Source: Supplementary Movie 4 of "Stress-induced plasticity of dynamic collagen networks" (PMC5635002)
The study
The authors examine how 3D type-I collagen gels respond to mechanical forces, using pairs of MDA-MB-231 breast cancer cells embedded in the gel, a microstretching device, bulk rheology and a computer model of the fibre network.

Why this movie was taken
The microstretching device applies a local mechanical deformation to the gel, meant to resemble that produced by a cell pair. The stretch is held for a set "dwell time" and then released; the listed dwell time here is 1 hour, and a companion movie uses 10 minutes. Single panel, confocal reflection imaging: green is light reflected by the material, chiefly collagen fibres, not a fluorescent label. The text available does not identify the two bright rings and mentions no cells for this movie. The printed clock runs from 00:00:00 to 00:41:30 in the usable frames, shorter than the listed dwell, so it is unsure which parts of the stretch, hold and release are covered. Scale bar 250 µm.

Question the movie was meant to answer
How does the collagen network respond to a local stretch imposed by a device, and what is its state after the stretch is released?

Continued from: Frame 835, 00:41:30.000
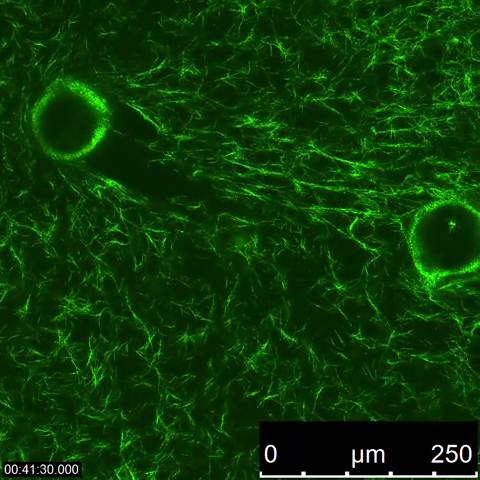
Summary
The system is a reconstituted collagen gel, apparently without cells: a water-filled fibre network held together mostly by weak contacts. The same fibres appear in the companion 10-minute recording, so this gel had probably been stretched before. It stays nearly still for about eight minutes. By 17:40, one presumed probe has moved roughly 100 µm, and spacing has grown from about 363 to 450 µm. Short, wavy fibres between the probes become longer, roughly parallel tracts, mostly after the first 40 µm of pull, probably by rotating and straightening. The gel farther below is dragged along without forming tracts. A fibre-poor pocket lengthens and narrows behind the moving probe.

Alignment then persists unchanged until about 1:26, while small outward drifts and steps, followed by the network, raise spacing to about 468 µm. In other collagen gels, fibres slide and stress relaxes under such a hold (PMC12283068); here no force was measured. Release starts near 1:26. By 1:37:00 spacing is about 378 µm, and fibres have shortened, buckled and folded, but much of the network stays displaced and partly aligned. The restarted clock (00:00:10–00:41:30) is a replay, so it is not a second test.

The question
The movie answers this largely, with limits. Under stretch, collagen aligns between the probes, mainly above their direct line, and stays aligned while held. On an orientation score from 0 (random) to 1 (parallel), fibres near the fixed probe rise from 0.24 at 00:00:00 to 0.57 at 00:17:40. At 1:37:00 they still score 0.38, against 0.25 at the same probe spacing during the pull. Fibres between the probes also remain about 35–45 µm, and gel below 10–25 µm, out of place, although the probe is only about 16 µm short of its starting position. This supports lasting remodelling, probably through slipped and re-formed contacts.

In the 10-minute companion, the score is back at its starting level (about 0.2) at a similar spacing, and displaced fibres finally return to within about 6 µm. A longer dwell therefore goes with more retained change, but the hour-long stretch was also larger and came on an already stretched gel. The probe had not quite returned, focus drifted, and no settled, probe-free state was seen.

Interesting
First, collagen does not simply follow the probe back. In the companion, fibres between the probes stay about 25 µm out of place until they jump back within ten seconds, at 33:10; in the hour-long movie no such return is seen by the end. The jump could be sudden recoil of a caught network or a change of focus. If it is recoil, the 1:37:00 state might still reverse. I am fairly sure of the displacements, less of their permanence; longer imaging in three dimensions after removing the probe would test it.

Second, fibres on the moving probe's lower flank fold into a compact curl within 80 seconds during release, while tracts near the fixed probe change later and less. Collagen lengthened by slip during the hold could buckle when shortened, as collagen does under compression (PMC6868165), but the probe may push it. My confidence is moderate; embedded beads after short and long holds of equal stretch could separate these.

Third, alignment develops above the probe axis, where some fibres already ran parallel, and only after much of the early pull. Initial architecture or the earlier stretch may bias the load path, or the pocket, which existed before either pull, may divert it. This is tentative; measuring orientation before stretching in many fresh gels, or pulling in another direction, would test it.

